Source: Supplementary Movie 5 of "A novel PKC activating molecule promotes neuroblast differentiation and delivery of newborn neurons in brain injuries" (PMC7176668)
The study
The authors test a plant diterpene, EOF2, which activates protein kinase C (PKC), and ask which growth factors it makes cells release and how it affects the formation of new neurons. Release is followed in HEK293T cells carrying double-labelled growth factor precursors.

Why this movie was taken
It belongs to the TGFα set. Serum-starved HEK293T cells express mCherry-TGFα-eGFP, with mCherry on the part outside the cell and GFP on the part inside. If the outer part is cut off and released, the mCherry/GFP ratio should fall. From the order in the text this is the vehicle (diluent) recording, with EOF2 and the PKC activator PMA in the next movies; no label in the frames confirms this. A single panel shows the background-subtracted mCherry/GFP ratio pixel by pixel in false colour, on a scale running from red to blue; the colours are not the fluorophores themselves. 40× objective, one image per minute, about 180 min of treatment; no clock or scale bar is printed.

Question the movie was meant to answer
Does the mCherry/GFP ratio of the TGFα reporter change over time in this condition, and if so, when and where in the cell?

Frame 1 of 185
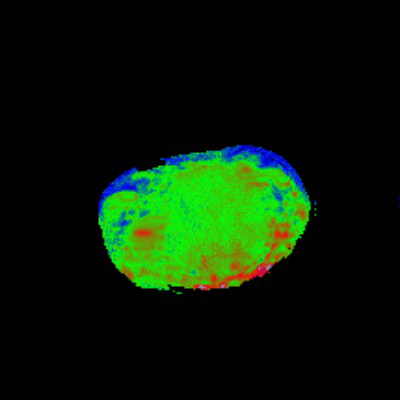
The reporter here is a TGFα precursor, a single-pass membrane protein carrying mCherry on its outer part and GFP on its cytoplasmic tail. In other work, such precursors travel through the ER and Golgi to the plasma membrane, where metalloproteases, chiefly ADAM17, cut them near the membrane. The outer part, with mCherry, then diffuses away while GFP stays with the cell, so the ratio falls. PKC activation promotes this shedding; serum starvation should keep growth factor signalling low beforehand. If this is the vehicle recording, it tests how much precursor the cell sheds without added stimulation, and how far new synthesis replaces it.

At the start, one rounded cell, or possibly a tightly joined pair, holds a mid-scale ratio through most of its area, consistent with largely intact precursor, though a single frame cannot measure cleavage. A compact spot off-centre differs from its surroundings and may be a secretory or endolysosomal compartment, where mCherry can outlast GFP. Opposite edges sit at opposite ends of the scale; slight misalignment of the two channels could produce that, so it is not yet evidence of shedding on one side. This pattern is the baseline for judging later change.

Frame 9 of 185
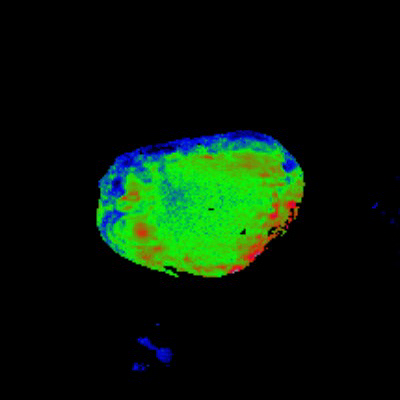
Over these first eight minutes or so, the cell keeps most of its TGFα precursor at the same mCherry/GFP balance. The broad interior stays mid-scale, with only a faint patch that strengthens and weakens from minute to minute, so there is no sign of a rapid, cell-wide loss of the outer domain. That fits slow basal shedding balanced by new synthesis, as expected if this is vehicle, though it is too early to exclude a delayed response.

The compact compartment persists beside the large central area, probably the nucleus with cytoplasm above and below it, which supports a stable perinuclear organelle such as Golgi or lysosomes.

The band at the blue end of the scale widens along the upper and adjoining side margins, while the opposite edge keeps its red-end signal. Local precursor cleavage could contribute, but the cell also shifts and changes outline slightly, and channel misalignment would give the same opposed rims. Weak patches outside the cell are probably dim neighbouring material near the detection threshold, not released TGFα, which would diffuse away.

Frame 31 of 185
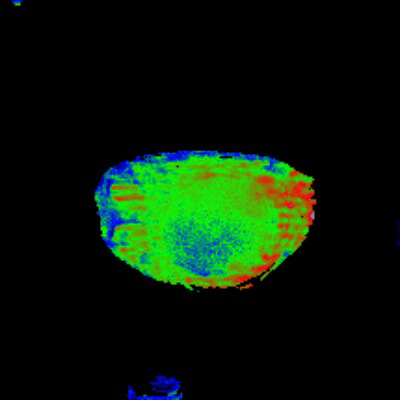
The cell still shows no cell-wide drop in mCherry/GFP after about 30 minutes: most of its area stays mid-scale, so bulk loss of TGFα's outer domain is not evident, and basal shedding is probably slow or matched by new synthesis.

The clearest change is in the broad interior, where a faint, grainy region toward the blue end of the scale moves to the lower half, strengthens until about frames 24–25 and then fluctuates without leaving. Its slow, local onset could reflect the nucleus and the membranes over it shifting as the cell elongates; a nucleus that largely excludes this membrane protein would also give a noisy ratio. Small gaps without a valid ratio open and close in the same region until about frame 27, as weak reporter near threshold would produce. Local build-up of cleaved GFP tails is possible but unproven.

I would correct my earlier "stable organelle": that compact spot fades by about frame 16, while another emerges on the opposite side of the interior. Moving or refocused secretory or endolysosomal compartments could explain this. The red-end rim spreads up the end away from the blunt side while the upper blue-end rim thins. The rims therefore still lie opposite each other, and cleavage confined to one side is not shown.

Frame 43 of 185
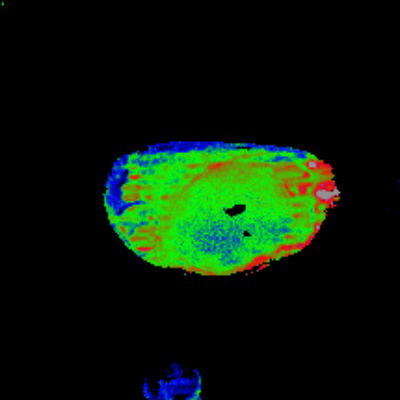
The cell still keeps most of its TGFα precursor at the same mCherry/GFP balance after about 42 minutes, so there is no sign of bulk shedding. The grainy interior patch persists without spreading steadily.

The main activity is at one end, where the cell pushes out and lengthens slightly; much of its overall displacement is shared with the neighbour and is probably stage drift. That end becomes ragged by frame 37, and small off-scale patches recur there. Ruffling or blebbing membrane that moves between the two exposures, or is very thin, could produce such extremes; local cleavage is not needed to explain them.

The small gaps without a valid ratio, nearly absent around frames 28–31, reopen from frame 33, almost vanish at frame 41 and return nearer the centre. They may be vacuoles or nuclear areas where the membrane reporter falls below threshold. The curved boundary around the rounded central region becomes clearer, supporting a nucleus wrapped in reporter-bearing membranes.

The second compact spot I noted is gone by frame 33, so it too was transient.

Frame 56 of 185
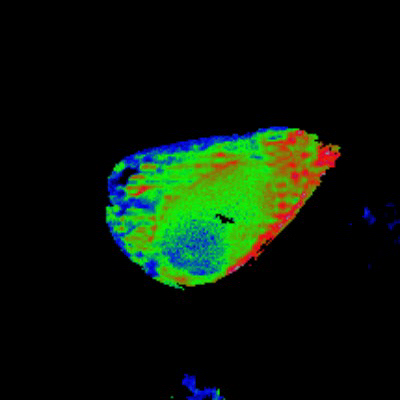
The cell is remodelling its shape more than its reporter: over these 13 minutes it goes from an oval to a wedge, drawing one end into a ragged, tapered corner while the adjoining margin straightens. A thin process reaches out from the corner at frames 51–54 and is drawn back into a ragged tip at 55–56. In other adherent cells, a straight edge like this is often an actomyosin bundle under tension between adhesions, so this cell is probably protruding and pulling on the substrate.

The grainy interior patch gathers into a compact, rounder area at the opposite, blunt side. It is strongest in the single frame 54 and weaker again at 55–56, so only its consolidation is convincing. The nucleus and overlying membranes being repositioned as the cell reshapes would explain this; local loss of TGFα's outer domain remains possible.

The tapered end, already partly at the red end of the scale, moves further that way at frames 55–56, too briefly to call a trend; thin or moving membrane could cause it. Elsewhere most precursor keeps its mid-scale mCherry/GFP balance, so bulk shedding is still not evident at about 55 minutes.

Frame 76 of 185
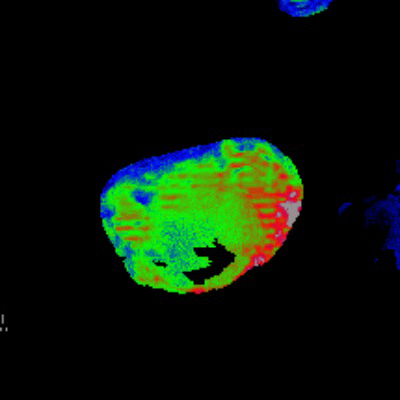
The cell gives up its protrusion and rounds off. It draws its tapered corner into a thin process again, longest around frames 57–59; this breaks up at 61–64, leaves only a short spike at 66–69 and is gone by frame 71, giving a smooth, convex end. In other adherent cells, partial loss of adhesion triggers actomyosin-dependent rounding (PMC10165398), so failed adhesion at the tip is a likely cause here.

The red-end rim at that corner weakens around frames 63–65, then broadens and goes off scale during the rounding. Membrane moving or thickening between the two exposures could explain this. In HEK293T cells shedding neuregulin after PMA, protrusions often lose mCherry/GFP quickly (PMC4929465); this protrusion stays mid-scale or higher, so it shows no such loss.

The grainy interior patch fades after frame 66, weakening the idea that cleaved GFP tails steadily accumulate there. Beside it, an area without a valid ratio grows from about frame 63 to nearly 4% of the cell, larger than the earlier passing gaps. A swelling vacuole, or a reporter-poor nuclear area falling below threshold, perhaps with bleaching, would fit. Most of the cell remains mid-scale at about 75 minutes, so bulk shedding is still not evident.

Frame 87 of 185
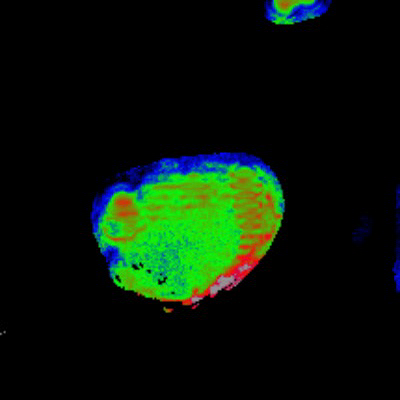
The cell stays rounded and reshuffles its interior, while most of its area keeps the same mCherry/GFP balance, so bulk TGFα shedding is still not evident at about 86 minutes. The large area without a valid ratio shrinks to scattered gaps by frame 83. This reversal argues against progressive bleaching, and against the lasting change I suggested; a vacuole leaving focus, or a reporter-poor nuclear region near threshold, fits better.

The blue-end margin along the upper side thickens by about half and moves further down the scale, mostly after frame 84. Surface membrane losing TGFα's outer domain could do this, but it accompanies the rounding, when a thin or lifted edge would also carry weak mCherry.

At the blunt end, a rounded region shifts toward the red end from about frame 83 and persists, as the neighbouring blue-end spot disappears. Secretory or endolysosomal membranes may be gathering there, with mCherry outlasting GFP in acidic compartments.

The red-end signal retreats from the rounded tip and concentrates along the lower flank. Its comb-like edge suggests scan-line offset or motion. Yet the neighbour's visible lower rim is mainly blue-end, so one uniform channel shift cannot explain every rim; cell thickness or local reporter differences may contribute.

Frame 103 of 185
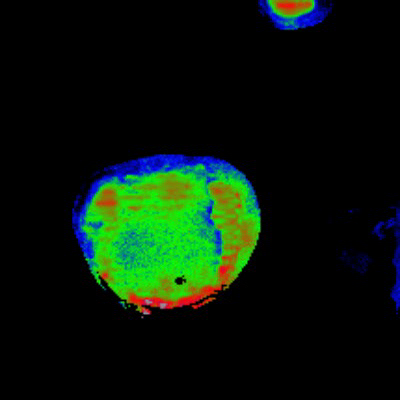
The cell rounds further and shifts toward its blunt side, farther than its neighbour at the edge of the field, so this is probably real movement under cortical tension and weak adhesion rather than stage drift alone.

Inside, a membrane-rich crescent separates from the broad central region. A notch at the upper margin deepens from about frame 92, and by frame 103 a narrow blue-end seam runs down the crescent's inner border. The crescent may be ER or Golgi pressed beside the nucleus, or part of a tightly joined second cell. Its opposed blue- and red-end borders could reflect movement between exposures, so the seam does not establish local cleavage.

The red-end compartment at the blunt end persists, favouring a lasting endolysosomal or secretory cluster. Two rounded gaps enlarge by frame 92, then shrink, and one reappears, as vacuoles crossing focus might. The red-end rim moves to the cell's underside as the cell rounds. Most precursor stays mid-scale at about 102 minutes: bulk TGFα shedding is still not evident.

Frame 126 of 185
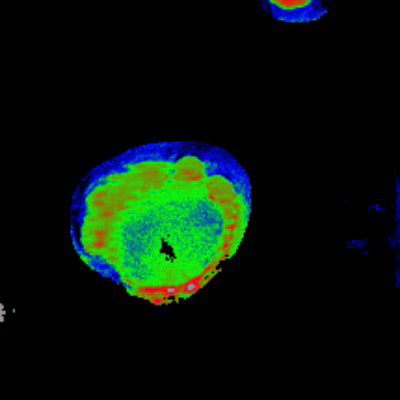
The cell gathers its reporter-bearing membranes into a horseshoe around a rounded central region, probably the nucleus with ER wrapped around it. The blue-end seam breaks up by frame 107 and is replaced by a broader grainy patch, which comes and goes and leaves the crescent joined to the rest of the cytoplasm; this weakens my second-cell alternative. The compact red-end compartment first strengthens (frames 105–110), then almost vanishes by 117, and only weak spots return along the blunt flank. Secretory or endolysosomal membranes dispersing or leaving focus would fit.

The blue-end margin, already broad above the cell, extends onto the shoulder above the crescent and drops further down the scale; its inner border becomes lobed while the outer outline stays smooth. The cell advances far less per minute than this margin is wide, so motion between exposures, which I suggested earlier, is unlikely to explain it alone. Peripheral membrane that has lost TGFα's outer domain is possible, but so are channel misalignment and weak mCherry at a thin edge, since the opposite rim stays at the red end.

The central gap nearly closes at frame 115, opens widely by 121, then shrinks, again without lasting change. The interior dips only slightly toward the blue end around frames 116–125 and remains largely mid-scale at about 125 minutes, without evident bulk shedding.

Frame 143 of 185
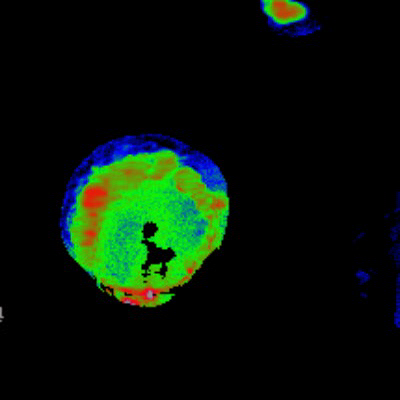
The cell continues to round up and concentrates a red-end signal along its blunt flank. Small spots there strengthen from about frame 131, and the upper one broadens into a compact patch by frames 140–143, so its membranes probably regrouped or came back into focus. The red end means high mCherry/GFP: in the companion recordings, presumably of EOF2 and PMA, cells move toward the blue end. This local change is therefore opposite to shedding; endolysosomes that quench GFP, or newly delivered intact precursor, could produce it.

The blue-end margin recedes along the lower blunt flank but stays broad above the horseshoe, whose lobes gradually flatten. Loss of TGFα's outer domain is thus not spreading around the periphery. A small blunt knob stands out at the lower edge from about frame 134, perhaps a bleb or retracting foot. The neighbour, moving further into view, also has a red-end core and blue-end rim, perhaps because thin edges carry weak mCherry.

Central gaps wax and wane but are larger overall by frame 140, as reporter-poor nuclear areas near threshold might be. At about 142 minutes, bulk shedding remains unseen.

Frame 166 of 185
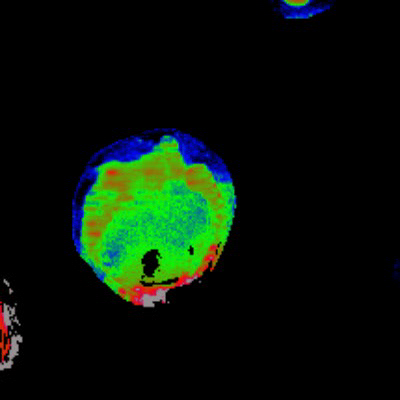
The cell opens a large central gap without a valid ratio and closes it again, while its mid-scale mCherry/GFP balance persists; bulk TGFα shedding is still not evident at about 165 minutes. The gap doubles to about 6% of the cell between frames 143 and 149, stays large to about 157 and is mostly gone by 161. The two grainy patches beside it meet above it as it closes and form one rounded area, strongest in the single frame 162, before softening. This supports a single reporter-poor nucleus near threshold, changing focus or shape, over lasting local cleavage.

One lobe of the horseshoe, a small rounded bump at frame 155, extends into a peak that nearly reaches the cell's edge by frame 162 and remains. This reverses the flattening I described; ER or secretory membranes moving outward, perhaps into a small protrusion, would fit.

The compact red-end cluster persists to about frame 161, then weakens, perhaps as endolysosomal membranes disperse. The lower rim goes further off scale by frame 166. Another cell entering the field also has an off-scale edge, so thin or misregistered margins probably contribute. Much of the cell's displacement matches its upper neighbour's, suggesting drift.

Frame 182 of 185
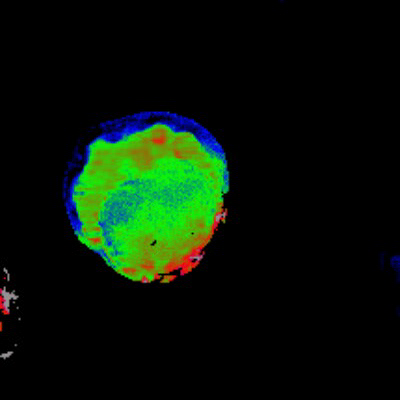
The cell ends close to where it began: most of its TGFα precursor keeps a mid-scale mCherry/GFP balance at about 181 minutes, so no bulk, lasting shedding is visible. If this is the vehicle recording, that fits slow basal cleavage, or cleavage matched by new synthesis, which a steady ratio cannot separate.

The horseshoe's narrow peak subsides into a broad bump, making the blue-end margin above it more even; outward-reaching ER or secretory membrane was probably drawn back. That margin still does not spread inward.

Gaps shrink, reopen around frames 174–177, then nearly vanish. Some form curved slits along the lower flank, so my single-nucleus explanation is incomplete; dim zones between membranes near threshold may contribute. The grainy area persists, but its strongest part switches sides between frames 179 and 182, which argues against steadily accumulating GFP tails.

Cytoplasm near the lower flank leans toward the red end from frame 171, though unevenly, possibly from endolysosomal membranes. The neighbours move in the same direction, so much of the displacement is drift.

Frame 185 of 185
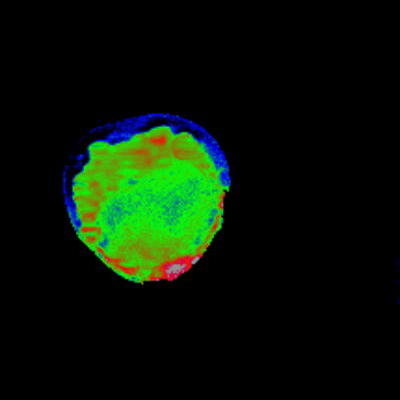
The cell finishes its three hours with most TGFα precursor still at a mid-scale mCherry/GFP balance (about 184 minutes). Its interior over the last ten minutes lies within about 1% of the first ten, so the movie shows no sustained, cell-wide loss of the outer domain. It does not prove that cleavage is absent: new synthesis could hide slow shedding.

The grainy central area softens over these last minutes, again opposite to progressive accumulation of cleaved GFP tails. Gaps open near the lower flank at frames 183–184 and close by 185, consistent with dim zones between membranes near threshold. An off-scale patch gathers at that flank, perhaps clustered endolysosomal membranes or a thick, moving edge.

Part of the lower blunt rim switches from the blue to the red end between frames 184 and 185, while a neighbour's off-scale edge disappears. Precursor turnover is unlikely to reverse a rim so fast, so focus or registration probably changed; this weakens local cleavage as the explanation for that rim. The blue-end margin above the horseshoe does not reverse with it and remains unexplained.

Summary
The TGFα precursor spans the membrane, with mCherry outside and GFP inside. Cutting by metalloproteases, chiefly ADAM17 and at the cell surface in other work (PMC5059621), would release mCherry and lower the ratio; new synthesis would restore it. Over 184 minutes the main HEK293T cell kept its interior near mid-scale, within about 1% on the colour scale between the first and last ten minutes, so shedding was probably slow or matched by synthesis.

The cell's shape and interior changed much more. It pushed out a ragged end by about 42 minutes, drew it into a tapered corner with a thin process by 50–58, and retracted it by 70. It then rounded up, and from about 102–125 minutes reporter-bearing membranes formed a horseshoe around a rounded central region, probably the nucleus. A grainy, lower-ratio area appeared there by 30 minutes, then moved, faded and returned. High-ratio clusters collected at the blunt flank from about 82 minutes, nearly vanished by 116, regrouped by 142 and weakened after 160. Gaps without a valid ratio opened and closed, the largest from about 142 to 160 minutes.

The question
For the bulk of this cell the answer is no: the interior ratio shows no sustained fall, apart from a passing dip of about 5% around frames 116–125. The same measurement does detect shedding: the interior falls by about a quarter over 155 minutes in the next recording and by about 70% over 184 in the one after, presumably EOF2 and PMA. Vehicle also left this kind of reporter unchanged in related work (PMC8115324), so the movie behaves like a vehicle control, though no label confirms it.

The ratio does change locally. The central area and flank clusters fluctuate. The one lasting change is the low-ratio margin on the upper side, which thickens and drops mostly from about frame 85, during rounding, and stays low; it pulls the whole-cell average down by about 5%. The opposite rim stays high, and part of the lower rim reverses within one minute (frames 184–185), so the margins are weak evidence for cleavage. Shedding balanced by synthesis cannot be excluded in one well-viewed cell.

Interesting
1. The cell retracts its protrusion (frames 59–71) and stays rounded. Starvation, weak adhesion or light damage could cause this. The rounding is clear; its cause is not. Compare unilluminated and serum-fed cells, image paxillin, and inhibit ROCK.

2. High-ratio clusters gather, disperse and regroup along the blunt flank (frames 83–161). Acidic endolysosomes, where GFP dims before mCherry, could hold internalised precursor; Golgi delivery or focus changes are alternatives. Confidence is low to moderate. Add lysosome and Golgi markers, and neutralise acidity with bafilomycin.

3. The low-ratio margin lies mainly on one side, outside the horseshoe, with a lobed inner border, and deepens as the cell rounds (from about frame 85 to the end). It could be surface membrane enriched in cleaved GFP tails, beyond intact precursor in the ER or Golgi. Confidence is low: the next recording also has opposed high and low rims from its first frame, facing the other way, so misregistration or weak mCherry at thin edges may contribute. Align the channels with beads, rotate the dish, and test an ADAM17 inhibitor or uncleavable TGFα.

